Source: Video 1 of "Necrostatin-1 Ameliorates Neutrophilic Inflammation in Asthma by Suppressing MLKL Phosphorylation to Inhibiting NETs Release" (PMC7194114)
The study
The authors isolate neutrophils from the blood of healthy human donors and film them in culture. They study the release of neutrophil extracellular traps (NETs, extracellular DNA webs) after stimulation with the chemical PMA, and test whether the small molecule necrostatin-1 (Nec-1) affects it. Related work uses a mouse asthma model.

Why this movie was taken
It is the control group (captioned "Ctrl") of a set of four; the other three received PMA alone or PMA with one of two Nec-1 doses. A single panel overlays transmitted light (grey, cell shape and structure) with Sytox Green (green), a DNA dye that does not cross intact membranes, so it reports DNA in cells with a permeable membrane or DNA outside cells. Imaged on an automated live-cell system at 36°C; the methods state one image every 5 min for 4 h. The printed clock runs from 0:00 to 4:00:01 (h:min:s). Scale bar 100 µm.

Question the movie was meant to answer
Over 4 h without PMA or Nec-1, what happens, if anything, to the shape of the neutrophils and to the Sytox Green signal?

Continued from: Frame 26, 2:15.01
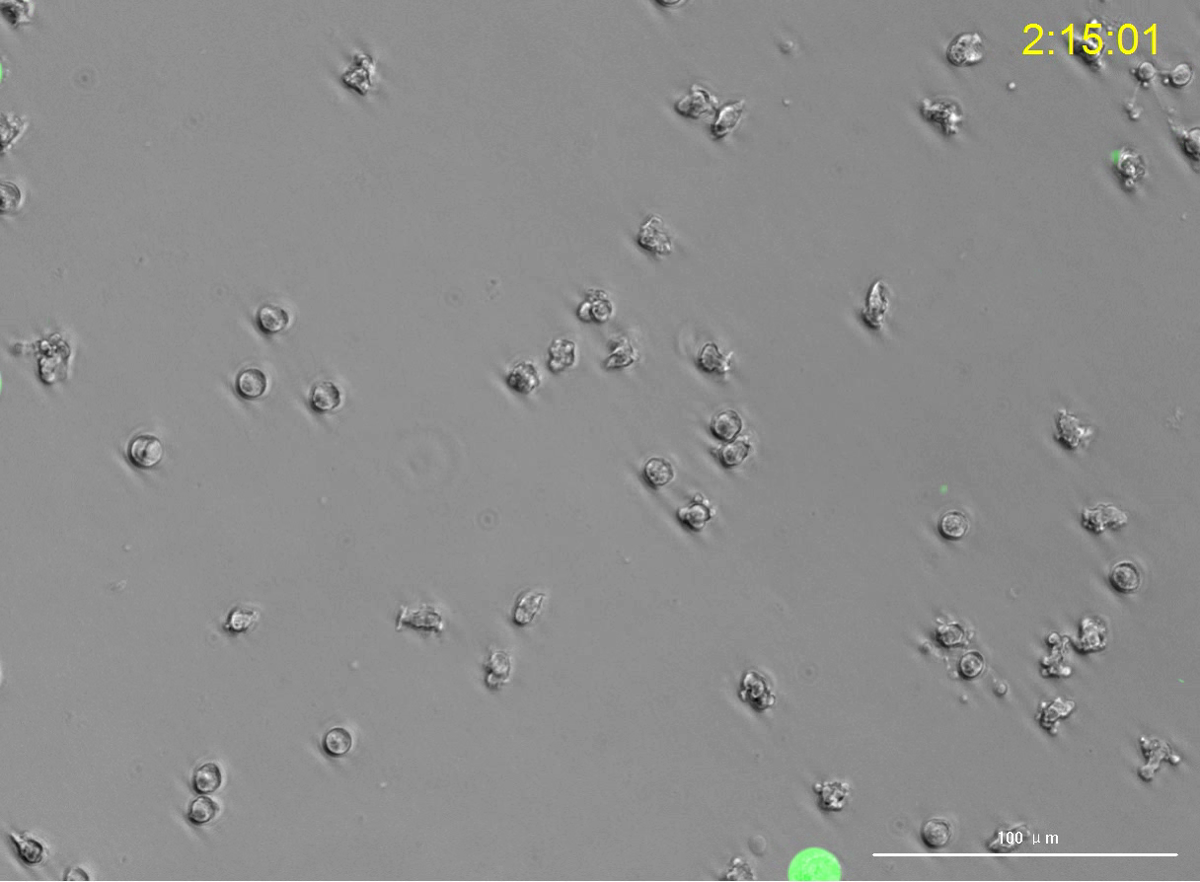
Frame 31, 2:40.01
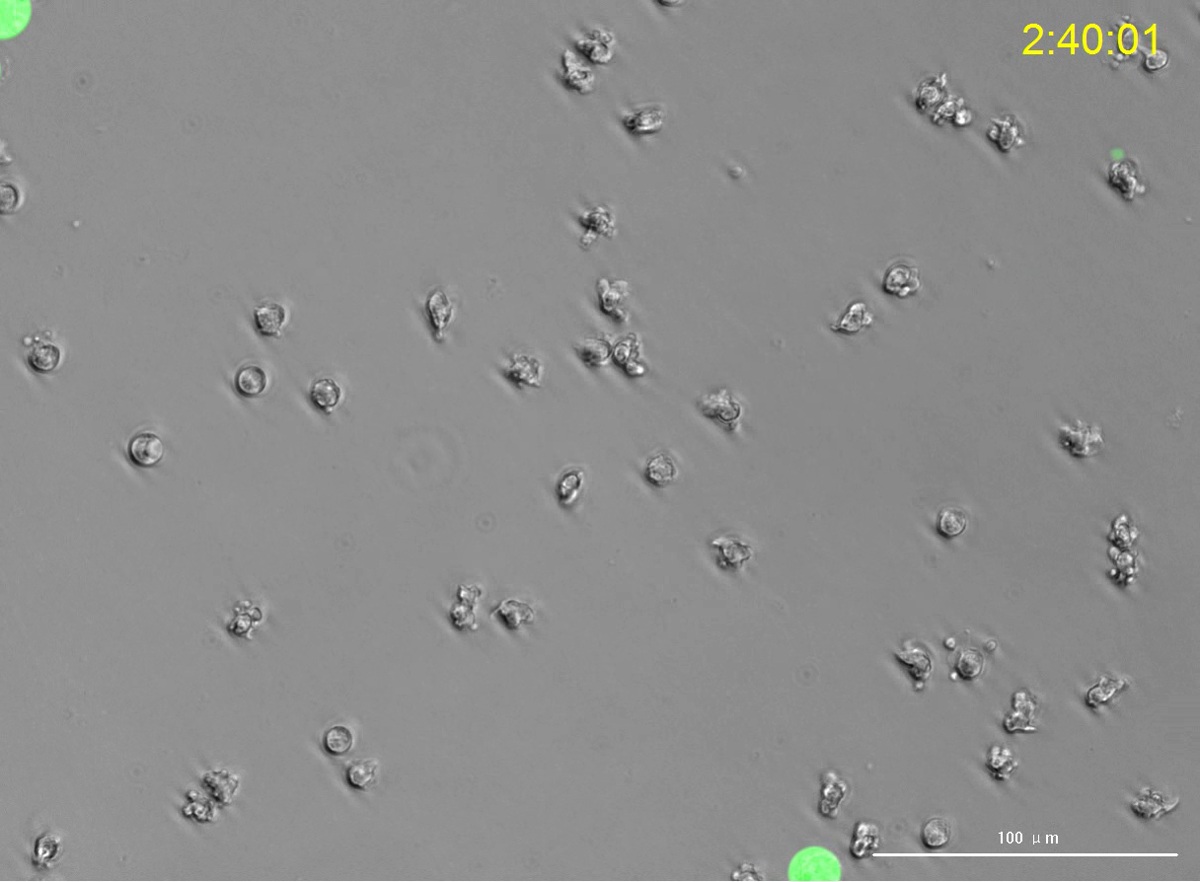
Activated neutrophils have grown to a large majority, with only about ten of some 45 cells still nearly smooth, yet none in view has become Sytox-positive. The upper member of the central pair, round for so long, ruffled after its partner left and then spread almost in place. Both spheres of the lower-left pair also roughened, probably through late adhesion and cortical actin remodelling. Two of the three long-quiet spheres have gone from slight to modest angularity or a small point, so slow activation there is now more plausible.

Contacts still turn over: two crawling cells right of the centre met, then lay about 20 µm apart 5 min later. Rounding persists too, as the large knobbed cell at the left edge is now compact with small particles beside it. The smooth lower-right sphere, ringed by small bodies, still excludes dye; shed blebs are likely, with early apoptosis or recovery both possible.

The large disc at the upper left came back over the edge already labelled, and is probably the one seen there earlier, while the lowest disc stayed fixed. The added signal is again not NET release here.

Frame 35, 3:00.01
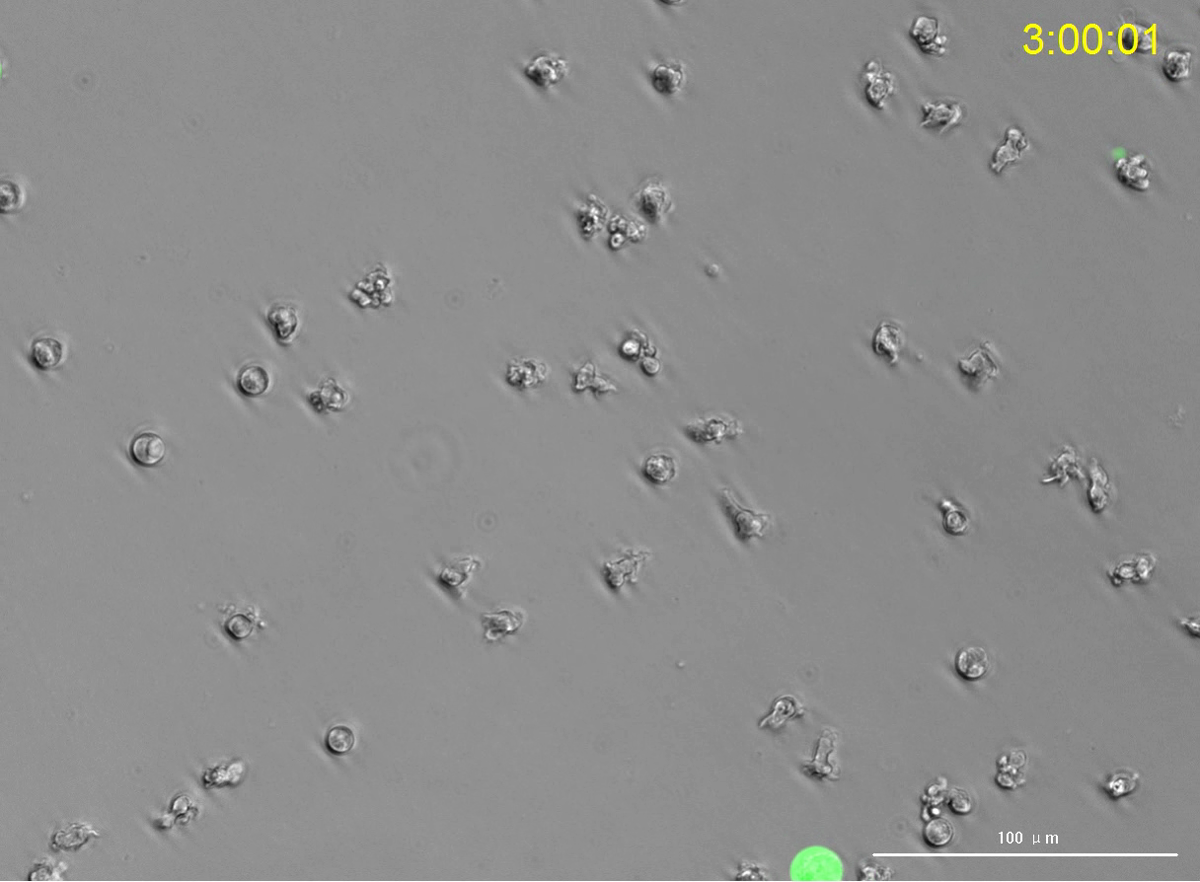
At three hours the unstimulated neutrophils remain mostly activated, motile and dye-excluding. Slow activation has now reached two of the three long-quiet spheres: one has a broad, knobby outline and another a blunt projection, both nearly in place, confirming that their earlier angularity was an onset. The third is unchanged, so age on the dish alone does not set the response. The internally divided sphere is also unchanged, but it is not a cell that never activated: it was probably the many-armed one of 1:15–1:20 and has stayed rounded since.

Crawling still makes brief contacts. Two cells right of the centre touched and lay side by side for at least 5 min, then separated to about 30 µm. A crawler probably covered some 24 µm in 5 min to join a pair, while another cell drew out a long process.

The lower-right sphere has lost its ring of small bodies but remains smooth and dye-excluding, consistent with recovery, though early apoptosis is not excluded. An isolated sphere has just formed a knob, perhaps a bleb.

The upper-left Sytox-positive disc drifted out and the lowest stayed fixed, so signal fell by export, with no visible NET release.

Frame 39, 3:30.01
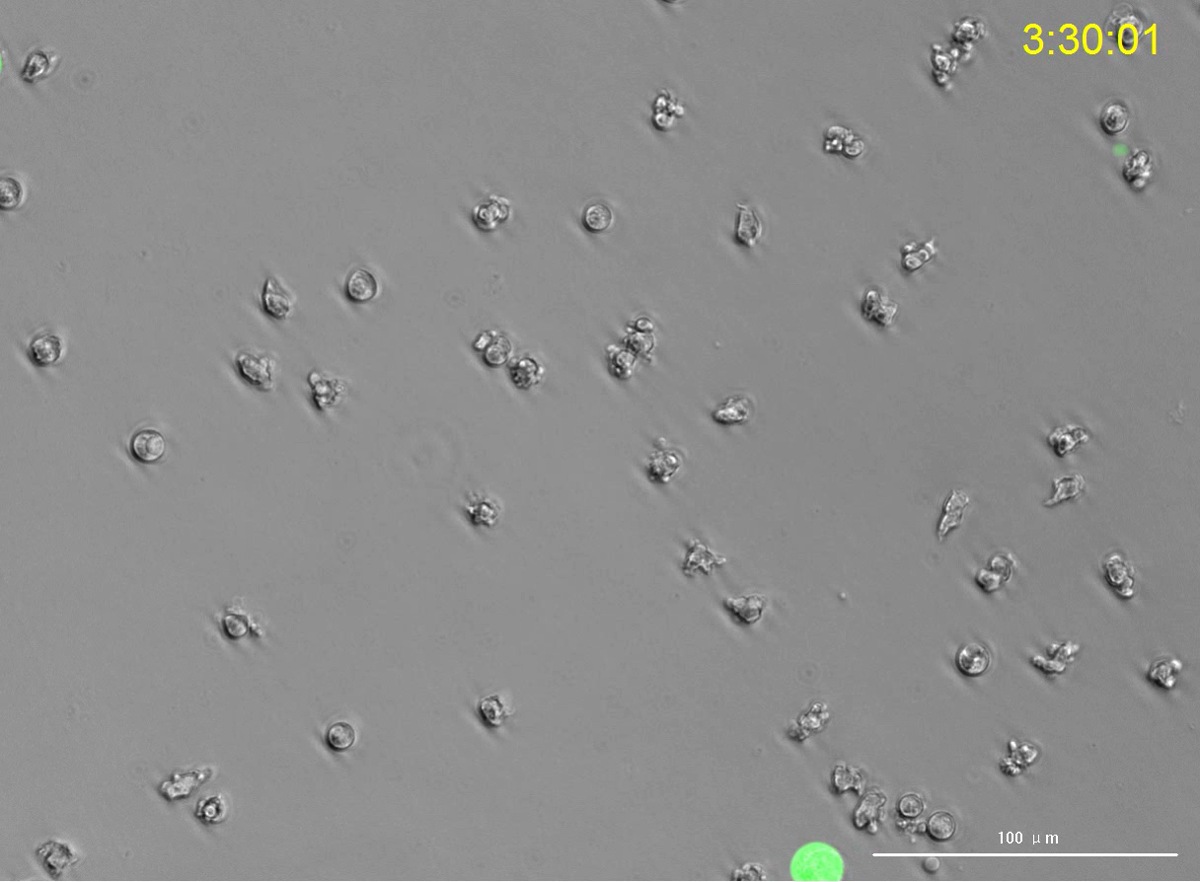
At three and a half hours the unstimulated neutrophils are still mostly activated: about ten of some 45 are nearly smooth, as at 2:40, but not all are the same cells. The last of the three long-quiet spheres became angular between 3:05 and 3:10, was broad by 3:20 and is now knobby. A sphere below the central cluster also roughened in place, after a crawling cell touched it and left; contact may have helped. Conversely, a heavily knobbed cell at left-centre became a smooth sphere by 3:20, and another above the centre did so between 3:05 and 3:20; both have stayed round. Such surfaces can therefore be withdrawn, but whether these cells have recovered or have rounded up in early apoptosis cannot be told from shape. The isolated sphere with a new knob probably elongated too.

Some central neutrophils carry large rounded bodies that rearrange within minutes, probably active blebbing, though early apoptosis remains possible. The internally divided sphere is unchanged.

No visible intact cell has taken up Sytox Green. The lowest disc stays fixed, and another labelled one straddles the left edge, showing by varying amounts.

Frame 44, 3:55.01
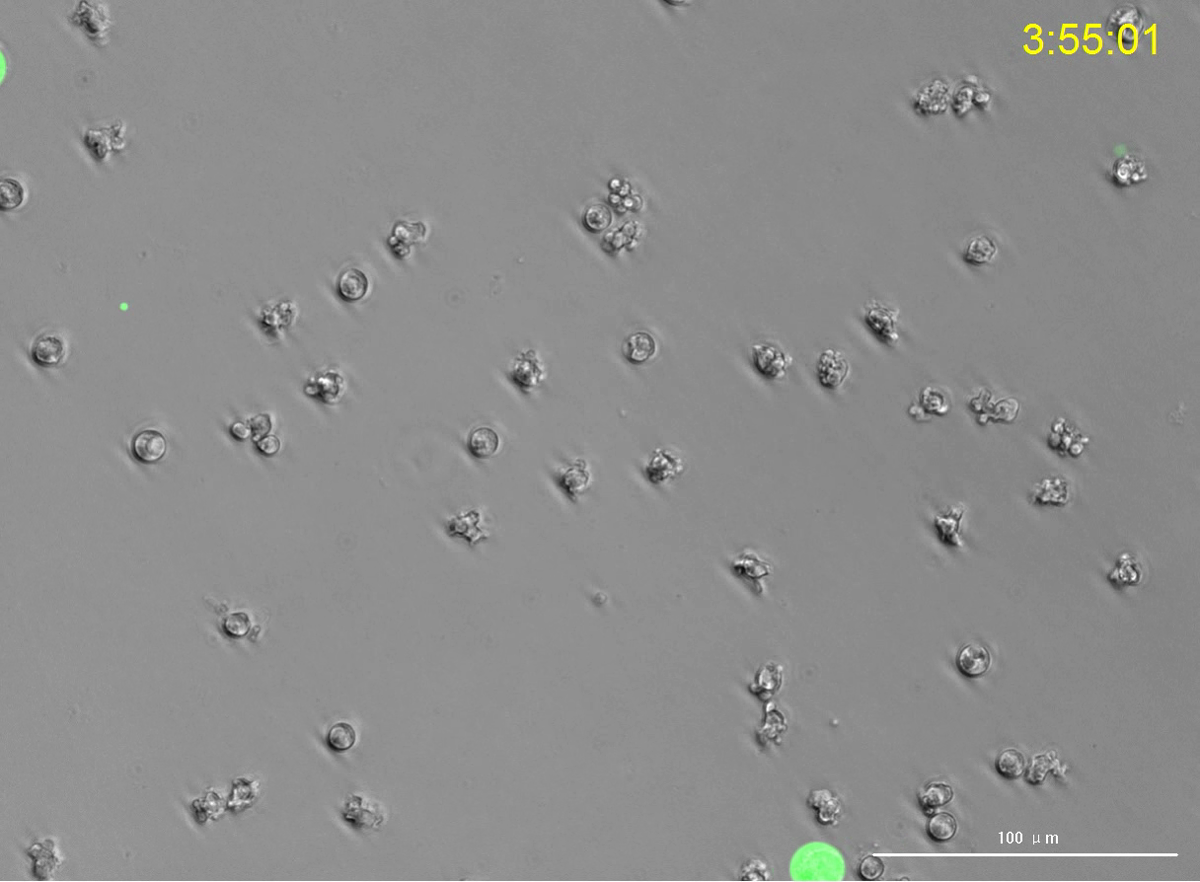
At nearly four hours, the unstimulated neutrophils are still blebbing, crawling and rounding. At least three knobbed cells have become smooth spheres, two almost in place: one from the central cluster and one near the lower right. The membrane has probably been drawn back onto the actin cortex, which may mean recovery. But the cells that rounded earlier after heavy blebbing, including the internally divided sphere and the one at left-centre, have stayed round without crawling again, so a quiet, early apoptotic stage with intact membranes is equally possible. The last of the three long-quiet spheres has meanwhile gone on from ruffling to resolve into several large round lobes, and a smooth lower-left cell has particles beside it; early apoptosis is possible there too.

Two crawling neutrophils gathered against a smooth sphere above the centre, which stayed smooth. That weakens my suggestion that contact helps activation. On the right, two cells stayed together for at least 10 min before one probably crawled some 35 µm away.

No visible intact cell has taken up Sytox Green. The new speck, away from any cell, drifted about 70 µm in 5 min, while the lowest disc stayed fixed. The baseline is therefore shape change without visible NET release.

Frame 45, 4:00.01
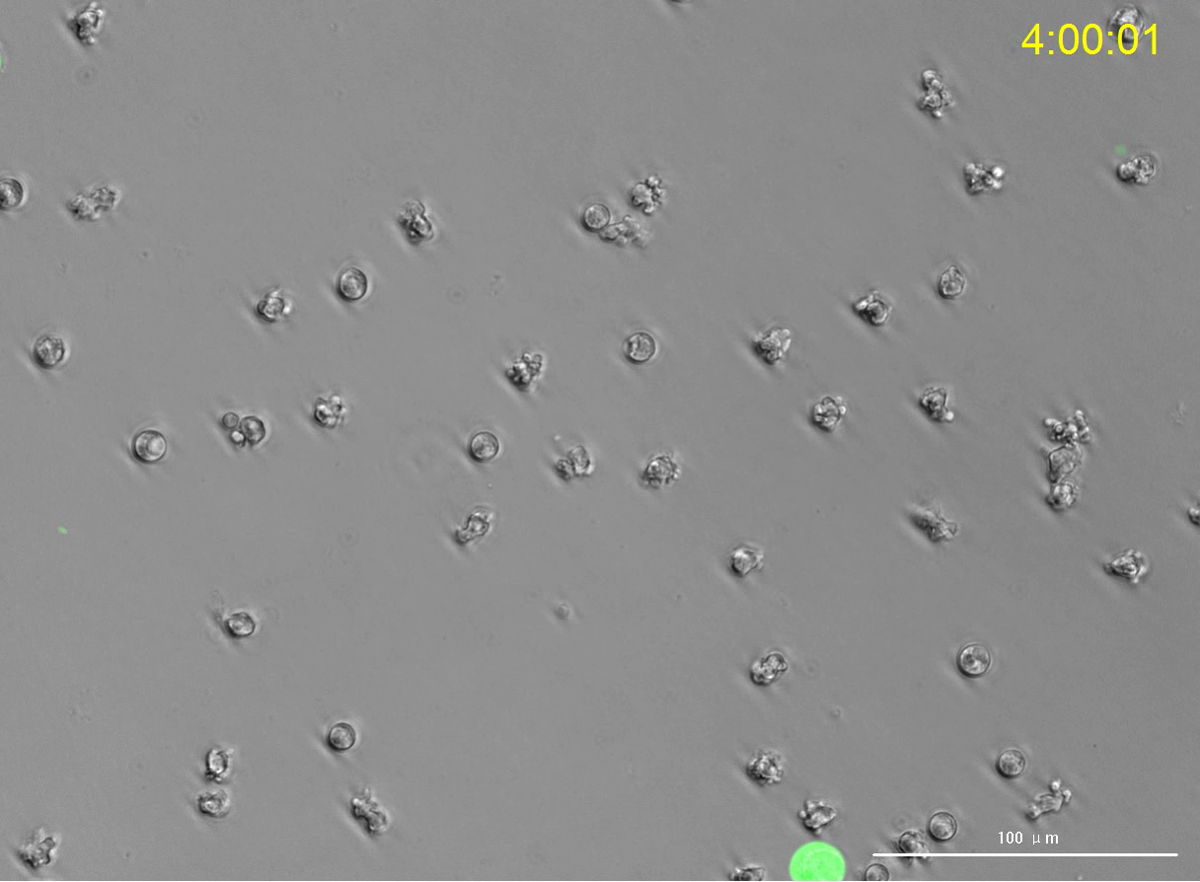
The unstimulated neutrophils finish the four hours motile, and no visible intact cell has taken up Sytox Green. On the right, a flattened cell probably crawled about 29 µm in 5 min and squeezed between two neighbours, forming a chain of three. Other contacts broke: the upper-right pair separated to about 32 µm, and two cells below the centre went from about 15 to 33 µm apart. About a dozen nearly smooth spheres remain, but most of them had knobs or arms earlier and have since rounded up, so they are not simply the resting cells of the start. One of these was left by a crawler without moving or ruffling, so contact again did not trigger activation.

The many-lobed left-hand neutrophil has rearranged its lobes, suggesting they are still active rather than fixed fragments; early apoptosis remains possible.

The Sytox-positive speck drifted about 76 µm, the left-edge disc has almost left, and the lowest disc stayed fixed. Without PMA, then, these cells ruffle, bleb, crawl and often round up again, while the dye signal comes mainly from remnants labelled before or outside this view. NET release off-field cannot be excluded.

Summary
Neutrophils circulate as spheres, but on a surface they can adhere, assemble actin protrusions and crawl, using strong cortical contraction. Without PMA, they did this while their membranes still excluded Sytox Green. At 0:00 most were smooth spheres and about a third already bore protrusions, ruffles or elongated bodies, probably primed by isolation. Through about 1:05 activation was sparse and reversible: several ruffled cells became spheres again, while others crawled against a slow drift that carried weakly attached spheres and debris. Active cells then rose from about ten of roughly fifty at 0:50 to nearly twenty at 1:20 and more than half by 1:40; from 2:40 only about ten were nearly smooth. Many bore rounded knobs, probably blebs, which moved or disappeared within minutes. Three neighbouring spheres stayed quiet past two hours, and the last roughened between 3:05 and 3:20. At 4:00 about a dozen cells were nearly smooth, but most of these had been knobbed or armed earlier and had rounded up. Discs, ribbons and specks of Sytox-positive material were probably dead-cell remnants; most drifted through or rocked at the edge, and one disc stayed fixed.

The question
Over 4 h without PMA or Nec-1, the population shifted from mostly smooth spheres (0:00, 0:50) to mostly ruffled, knobbed or elongated cells (from 1:40; 2:15, 2:40, 4:00), although individual cells often rounded again. Sytox Green signal did not build up: between two and seven labelled objects were in view at any time, no visible intact neutrophil became positive, and added signal arrived already labelled (1:30, 1:50) or left by drift (2:15, 3:00). This is not blindness of the count: applied to the paper's movie with PMA and 100 µM Nec-1, the same count rises from about 5 to nearly 70 labelled objects. In other live imaging, about 4% of unstimulated neutrophils were dye-positive at 3 h against about 60% with PMA (PMC5423591). The movie answers clearly for shape and for the absence of visible NET release here. It answers only partly for the whole culture, because cells drift in and out, release off-field would be missed, and apoptotic cells can exclude dye. One field cannot show a Nec-1 effect.

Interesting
1. Neighbouring neutrophils activated at different times: among the three quiet spheres, two were clearly changed by 3:00 and the third between 3:05 and 3:20, later becoming many-lobed. They might differ in age, priming or adhesion. The timing is clear, the cause unknown. CD62L, CXCR4 and active-integrin staining before tracking, plus integrin blockade, would test this.

2. Heavily knobbed cells could become smooth spheres, as at 1:25, 2:15, 3:20 and 3:50, sometimes with small particles nearby. Unlike the early ruffled cells, which switched on and off, several of these stayed round for the rest of the movie, with no clear return to crawling. They may have recovered after shedding vesicles, or be in early apoptosis with intact membranes. I am fairly confident of the lasting rounding, not of its cause. Annexin V, a caspase-3/7 reporter, a membrane dye and myosin II or ROCK inhibition would separate these.

3. Some smooth spheres slid with the drift while crawlers moved against it, although one roughened cell also drifted. Adhesion may therefore be partly separate from surface activation. I am moderately sure. Interference reflection microscopy under controlled flow, with β2-integrin blockade, would test it.

